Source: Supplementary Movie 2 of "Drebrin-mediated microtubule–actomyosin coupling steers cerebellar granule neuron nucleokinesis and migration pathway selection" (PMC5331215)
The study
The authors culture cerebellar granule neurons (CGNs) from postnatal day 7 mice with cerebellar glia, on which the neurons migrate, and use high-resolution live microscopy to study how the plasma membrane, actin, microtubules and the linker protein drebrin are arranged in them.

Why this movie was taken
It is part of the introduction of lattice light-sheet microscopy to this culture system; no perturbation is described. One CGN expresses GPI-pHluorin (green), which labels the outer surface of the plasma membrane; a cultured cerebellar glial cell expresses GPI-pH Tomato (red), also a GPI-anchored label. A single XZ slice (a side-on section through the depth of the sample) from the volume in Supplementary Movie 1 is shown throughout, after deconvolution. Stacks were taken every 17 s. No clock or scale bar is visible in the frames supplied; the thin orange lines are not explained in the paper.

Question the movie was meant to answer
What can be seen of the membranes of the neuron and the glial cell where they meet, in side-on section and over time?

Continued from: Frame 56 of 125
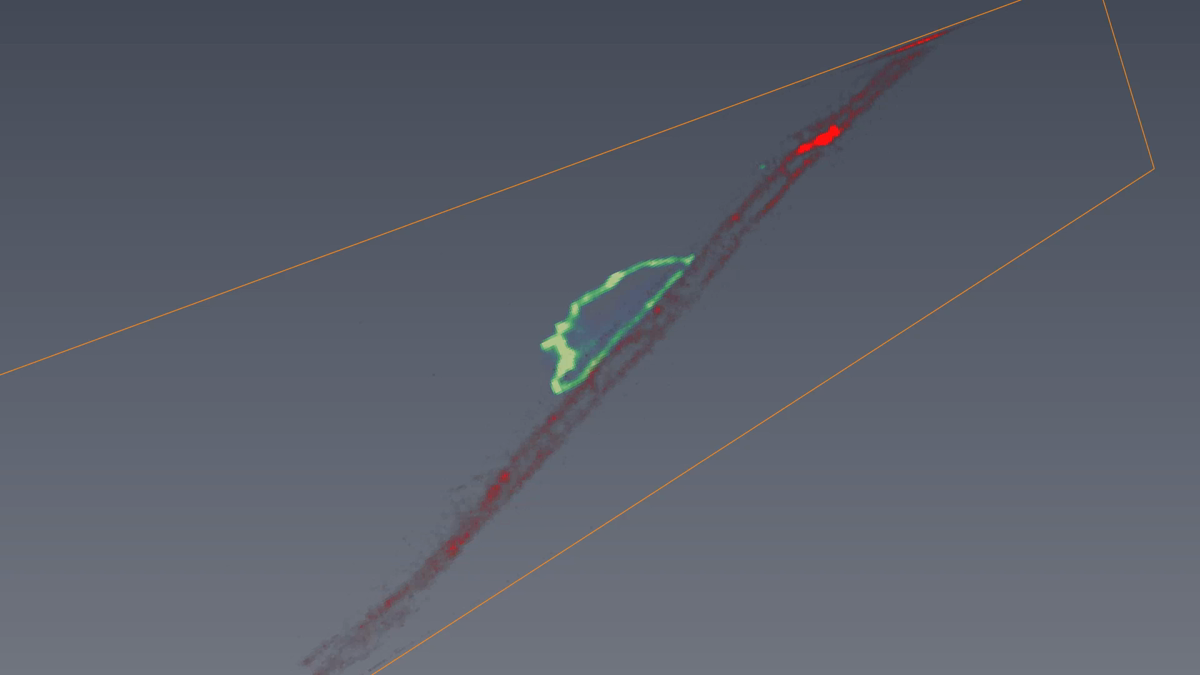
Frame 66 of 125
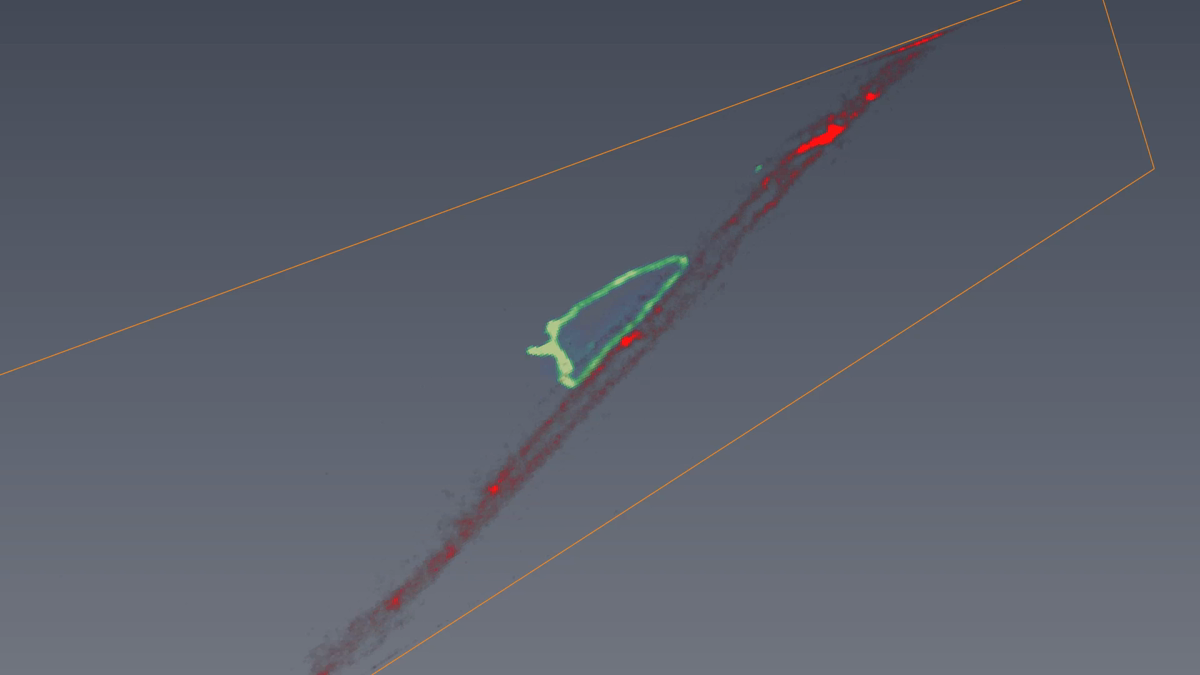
The neuron is now sending its protrusion away from the glia while its foot recedes from this slice. Over about half a minute, the GPI-pHluorin-rich spike first merges with the knob above it into a broad, pointed mass, then stands out as a longer, narrower process with a separate knob at the upper corner. Actin polymerisation in a ruffle or filopodium-like process probably drives this, although a sheet cut edge-on would look the same.

The foot shrinks into a small rounded corner, nearly all of it in the first 17 s, shortening the contact from that side by about a twentieth of the section's width. It is a less fixed grip than I suggested. In the 3D rendering, however, a filopodium still lies over the glia from what appears to be this flank, so the neuron has not withdrawn from the glia here; the foot may only have left the plane. The mid-dome thickening spreads out and the free side straightens, perhaps as slack membrane is taken up. The wedge nearly closes again.

The rest of the contact stays fitted to the glia. Directly beneath it, a GPI-pH Tomato spot appears and elongates, possibly a glial fold or vesicle cluster, but distant spots brighten too, so a contact-specific response remains unproven.

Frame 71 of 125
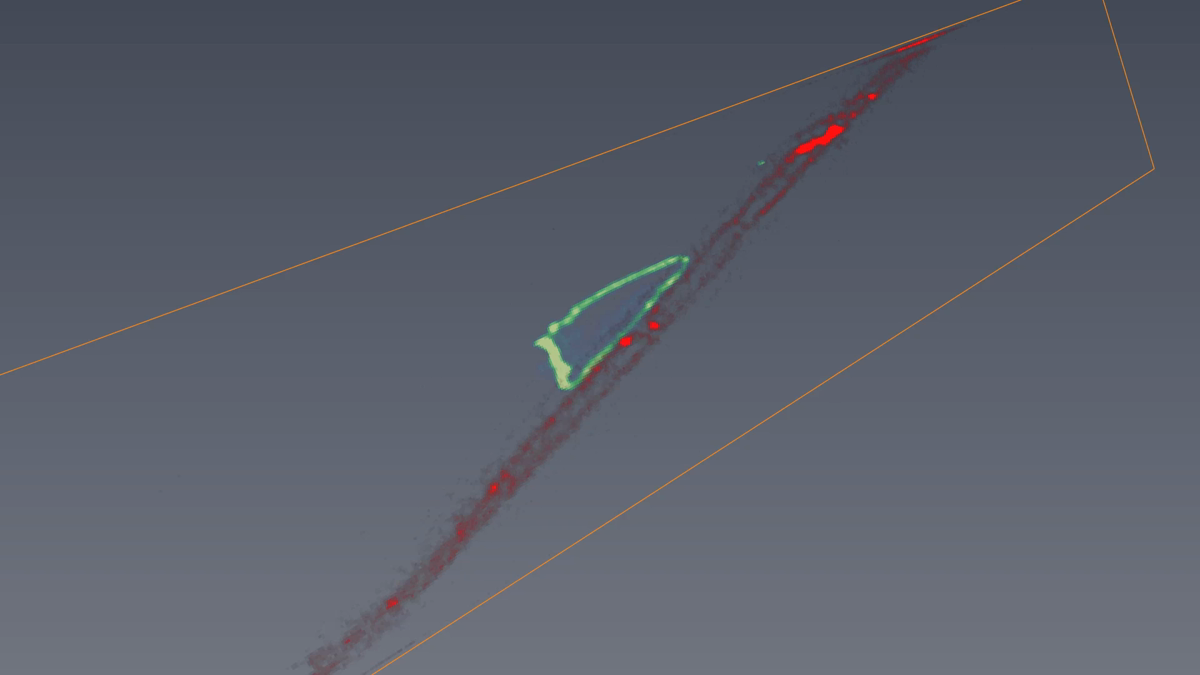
The neuron has taken its outward process back into the blunt flank, which now forms one thick wall reaching down to the glia. Within about 17 s, the narrow process shrinks to a short point, and the wall beneath it moves slightly outward and merges with the foot into a continuous band rich in GPI-pHluorin. The process was therefore short-lived, probably a ruffle or filopodium-like extension that collapsed into folded membrane as its actin support was lost, although a sheet tilting out of the slice would look similar. A narrow break separates this band from the knob at the upper corner, more likely membrane leaving the section than a real opening in the cell.

The free side smooths further except for a small bump near that corner, and the wedge holds its place, so remodelling is still confined largely to one flank. The contact side stays fitted to the glia. Beneath it, the elongated GPI-pH Tomato patch becomes compact and a second spot stands out closer to the wedge and deeper in the glial cell; a fold or vesicle cluster may have divided, or a separate structure may have entered the slice.

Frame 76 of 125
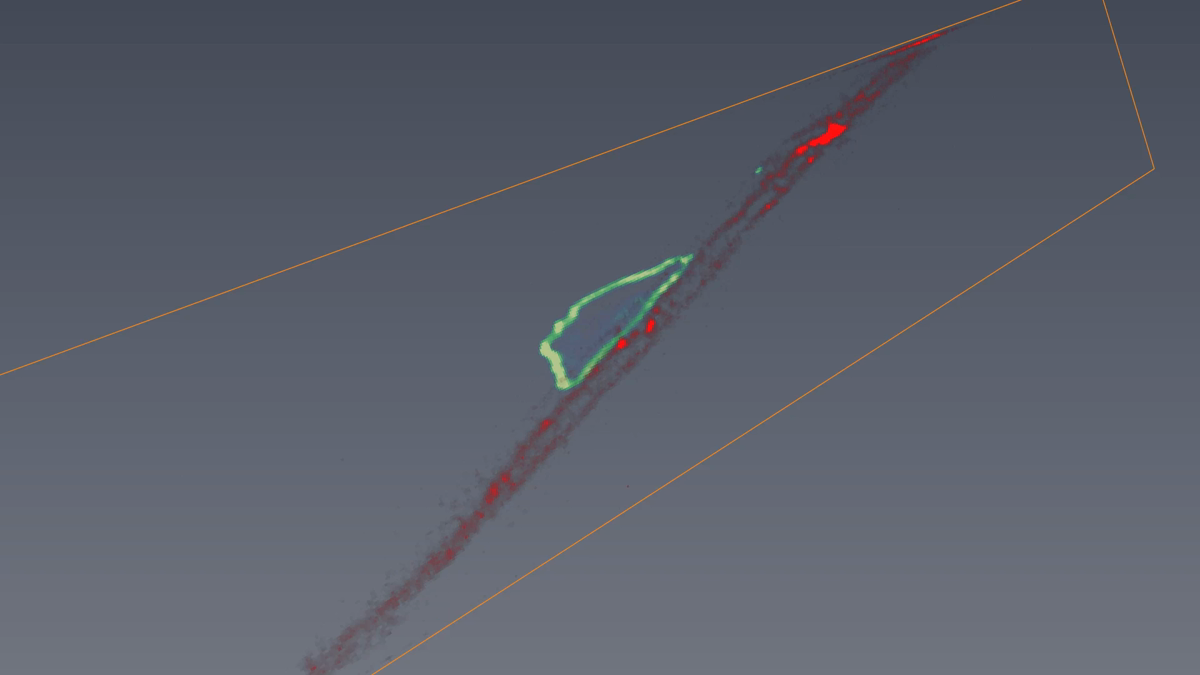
The neuron is pulling its blunt flank in and smoothing it again. The last point of the outward process withdraws into the wall, and the thick GPI-pHluorin-rich band becomes thinner and gently scalloped. This is consistent with bunched membrane spreading along the surface as the cortex draws in, although a fold leaving the slice would look similar. The wall now joins the upper corner through a row of small knobs, supporting my view that the break there was not a real opening. All of this takes about 17 s.

Near the wedge, the free membrane sags toward the glia and the tip gains a fine point, too short to count as advance. The contact side and its corner at the blunt flank hold. Beneath them, one GPI-pH Tomato spot shrinks while its neighbour lengthens, and distant patches also change, so glial turnover still is not tied to the contact.

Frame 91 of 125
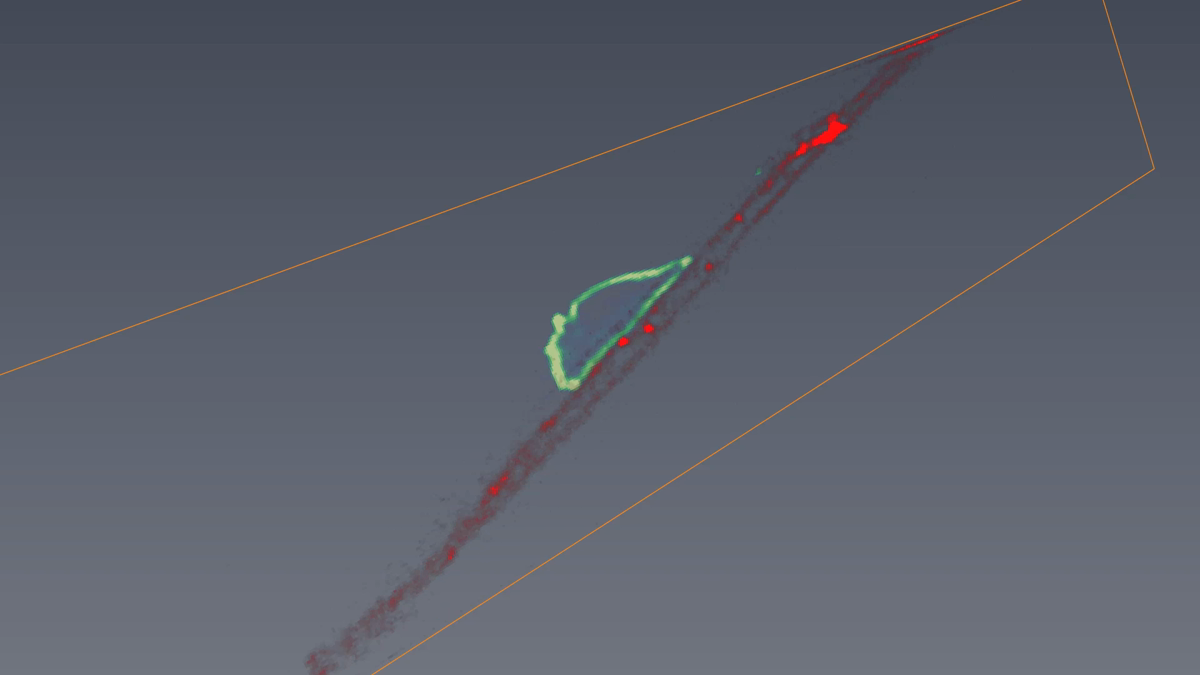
The neuron is crumpling its blunt flank again while the side against the glia holds. Over about half a minute, the uppermost of the small knobs first swells and stands clear of the wall, as the free membrane beside it bulges into a steeper shoulder. The knob then joins the wall in one thick, GPI-pHluorin-rich band, with a notch left between it and the shoulder. Cortical contraction at this flank could both bunch the membrane and push cytoplasm under the dome, though a ridge crossing the slice would also fit.

The corner at the glia becomes rounder but keeps its place, and the wedge tip does not advance, so the contact keeps its extent while the free wall above it folds. A similar notch beside a shoulder formed earlier, so this flank seems to fold and smooth repeatedly.

In the glial cell, one GPI-pH Tomato spot beneath the neuron disappears and another returns in much the same place, probably by leaving and re-entering the section. New spots appear beyond the wedge, and a distant patch enlarges.

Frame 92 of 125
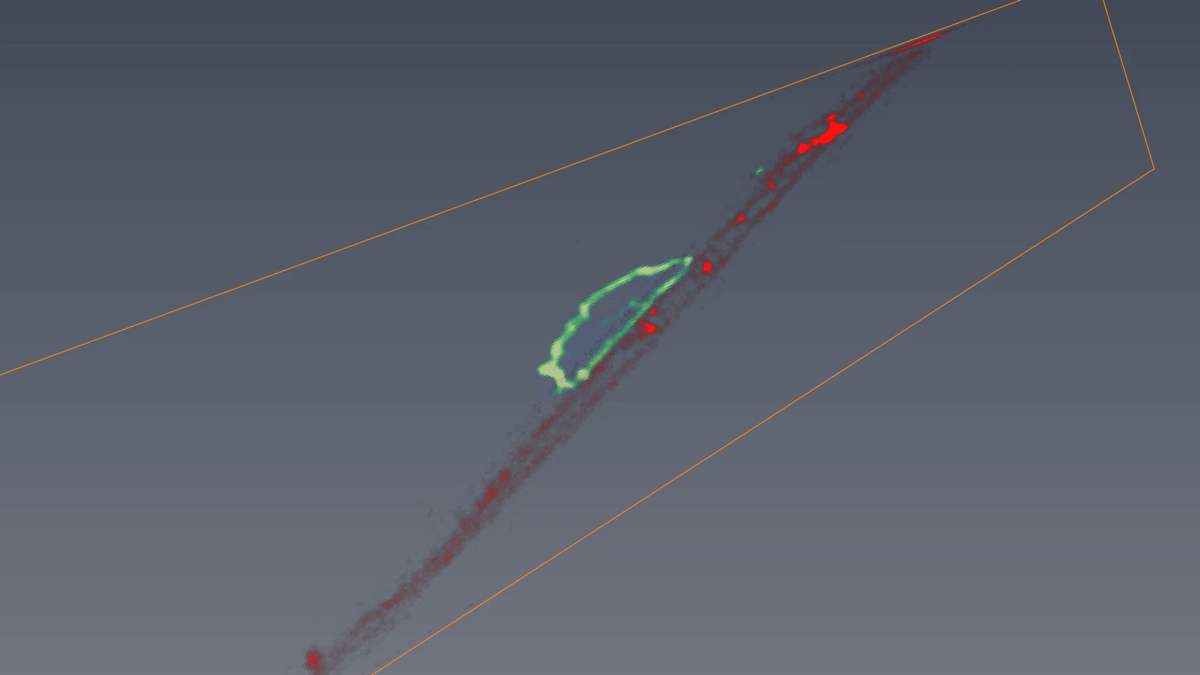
The neuron is drawing in the upper part of its blunt flank while pushing out a new protrusion lower down, nearer the glia. Within about 17 s, the knob and notch beneath the shoulder give way to a flatter, scalloped slope set closer to the soma centre, and the dome loses height. GPI-pHluorin-rich membrane is now concentrated in a stubby outward process just above the glial corner. Contraction of the upper cortex with actin-driven protrusion below could shift folded membrane this way, though a tilted ruffle sliding through the slice would look similar.

At that corner, a small break separates the process base from a knob on the contact membrane, probably membrane leaving the section. The wedge holds. Internal GPI-pHluorin reappears, including a short spur from the contact membrane, perhaps an infolding or endocytic membrane.

The glial cell stays closely fitted; one GPI-pH Tomato spot beneath the neuron disappears, its neighbour broadens, and another brightens beyond the wedge.

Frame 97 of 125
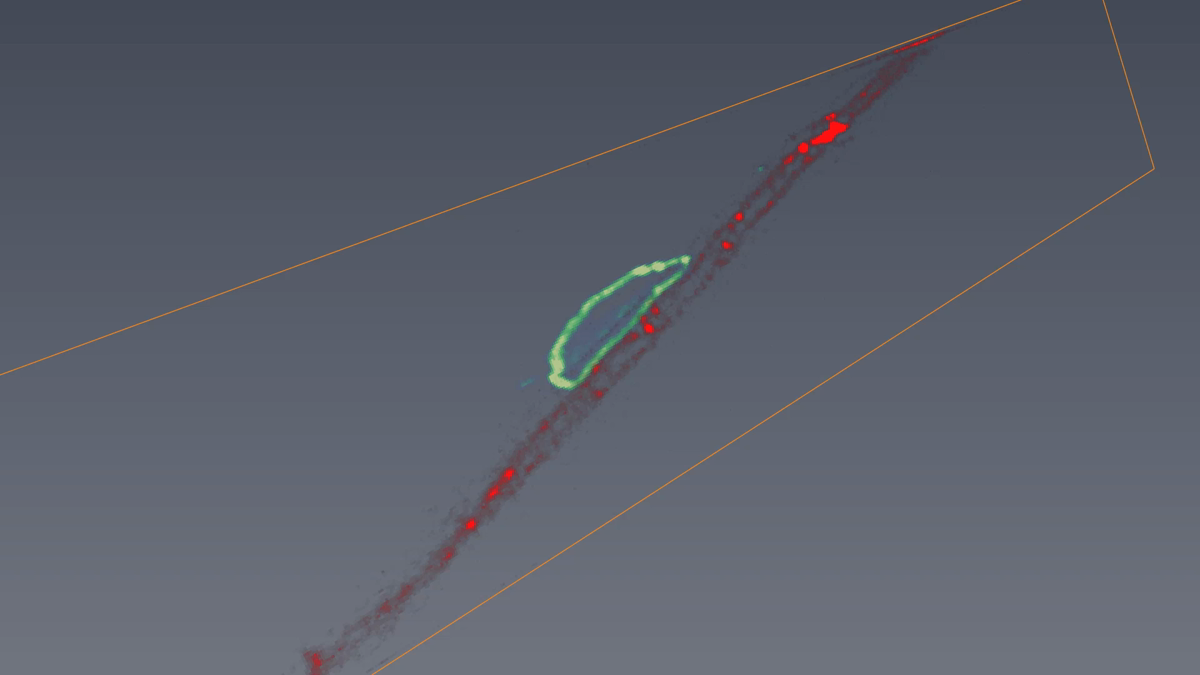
The neuron has taken back its outward process and rounded off its blunt flank. Within about 17 s, the GPI-pHluorin-rich process shrinks into a thick cap at the glial corner, while the scalloped slope above becomes a smooth dome, consistent with the cortex drawing in the protrusion and its folded membrane spreading along the surface. The outline is now continuous at that corner, supporting my reading that the break was not a real opening. A faint streak of GPI-pHluorin lies just outside this flank, most likely a filopodium mostly out of the slice, since the 3D rendering shows short ones there at this time; membrane left behind during retraction is less likely.

Folding now shows nearer the wedge, where two beads thicken the free membrane, but the tip does not advance. The internal spur is gone, leaving faint patches, so it was transient or left the section.

The contact side stays fitted to the glia. GPI-pH Tomato spots persist beneath the neuron. The one beside the wedge is gone while another stands out farther along, so it may be a single vesicle-like structure moving away within the glia, or two structures crossing the slice. Distant spots brighten too, so turnover remains unlinked to contact.

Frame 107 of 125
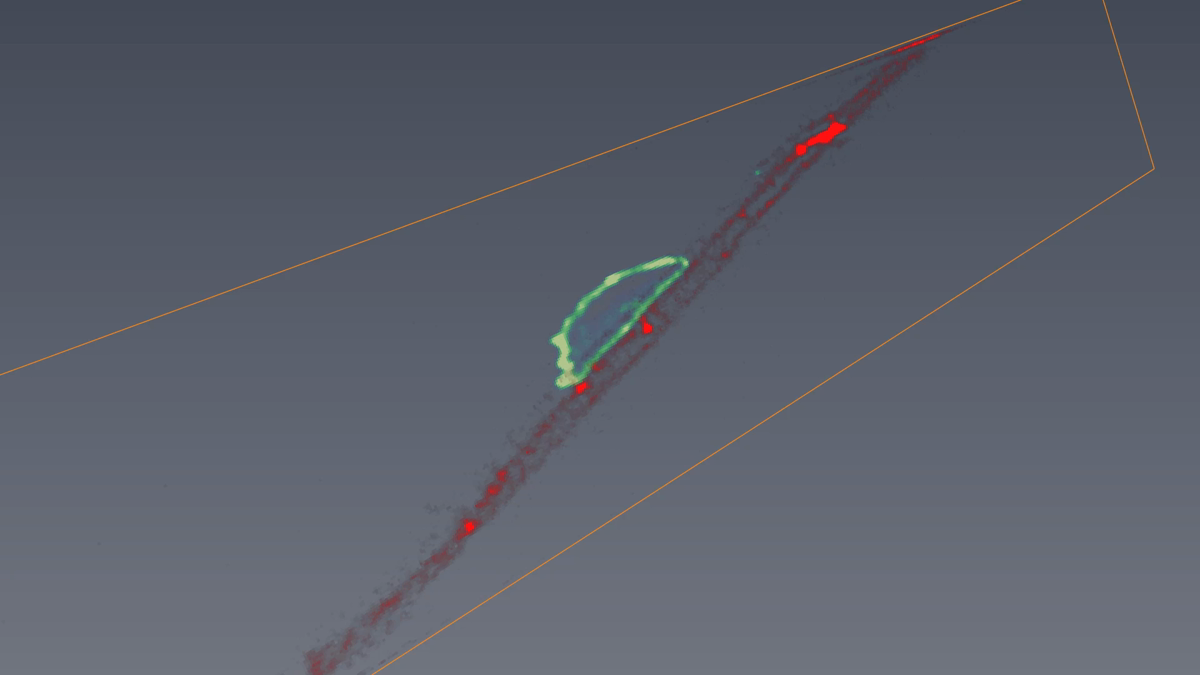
The neuron is crumpling its blunt flank again after a brief probing phase. In the first 17 s, the faint GPI-pHluorin streak outside this flank brightens into a separate spot near the glia, while a knob pushes out from the wall; 17 s later the spot is gone. That sequence favours a filopodium passing through the slice over membrane left behind, and the 3D rendering shows a short one on what appears to be this flank, although a shed fragment drifting away would look similar. The rounded cap then gives way to an inward-curving wall between two GPI-pHluorin-rich knobs, one at a new upper shoulder and one at the glial corner. Contraction of the unlabelled actin cortex probably draws this wall in, and the steeper dome could reflect cytoplasm displaced beneath it.

The beads near the wedge merge into a thicker stretch and another thickening appears mid-dome, yet the wedge tip and glial corner hold, so the contact keeps its extent. Internal GPI-pHluorin strengthens near the contact side, perhaps endocytic membrane.

In the closely fitted glial cell, a GPI-pH Tomato spot appears beneath the blunt corner while those beyond the wedge fade; one coincidence does not establish a contact response.

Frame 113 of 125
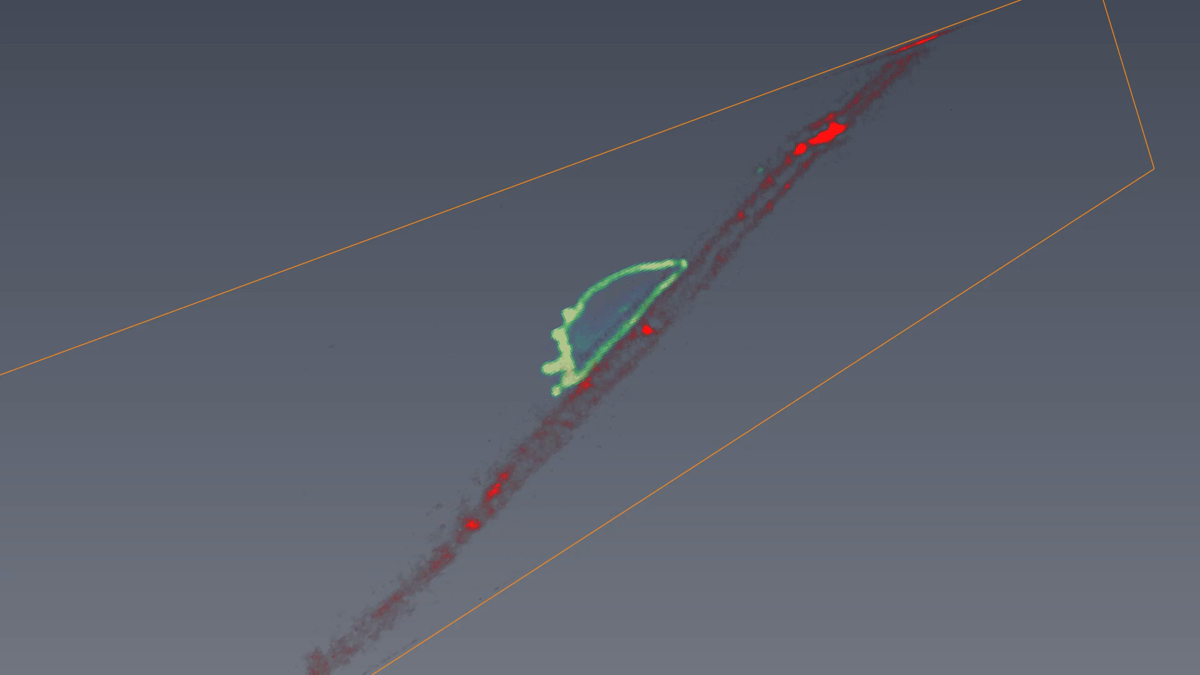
The neuron has switched its blunt flank from drawing in to protruding again, now at several points at once, within about 17 s. The inward-curving wall fills out into a thick, straighter band rich in GPI-pHluorin. A stubby process stands out from its lower part, a second short tip extends from the glial corner, and two knobs flank a small notch at the upper shoulder. Renewed actin assembly in ruffles or filopodium-like processes probably drives this, though one folded sheet cut across could appear as separate fingers.

The thickenings along the dome and near the wedge smooth out meanwhile, so slack membrane may be feeding the blunt flank, but the slice cannot show such flow. The lower tip gains only about a twentieth of the section's width and the wedge holds, so this remains probing to one side. Internal GPI-pHluorin near the contact side fades.

The contact side stays fitted to the glia. The GPI-pH Tomato spot beneath the blunt corner dims even as the neuron protrudes there, which gives no support for a contact response.

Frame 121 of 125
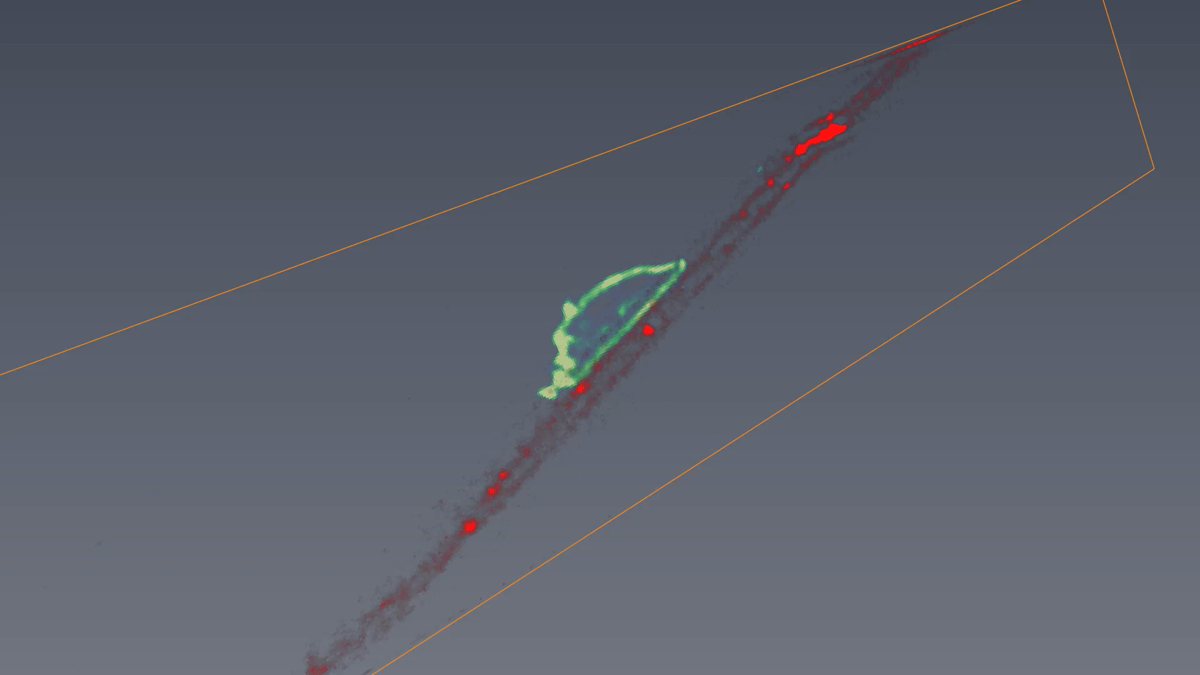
The neuron is concentrating its protrusion at the glial corner of its blunt flank and withdrawing the process higher up. Within about 17 s, the stubby process from the lower wall shrinks into a beaded band rich in GPI-pHluorin, while the small tip below it thickens into a short, pointed foot close to the glia. Actin assembly has probably shifted toward the corner, with membrane from the collapsing process feeding the foot, although one ruffle tilting through the slice would look similar. The foot gains another twentieth or so of the section's width, and the wedge and contact side hold, so this is still probing to one side rather than spreading of the whole contact.

The upper knob stands out more and the mid-dome membrane thickens again. GPI-pHluorin patches reappear inside the soma near the contact side, consistent with endocytic membrane entering the section or grazed infoldings.

In the closely apposed glial cell, the GPI-pH Tomato spot beneath the blunt corner brightens as the foot grows, but it dimmed during the previous protrusion, so the two show no consistent link.

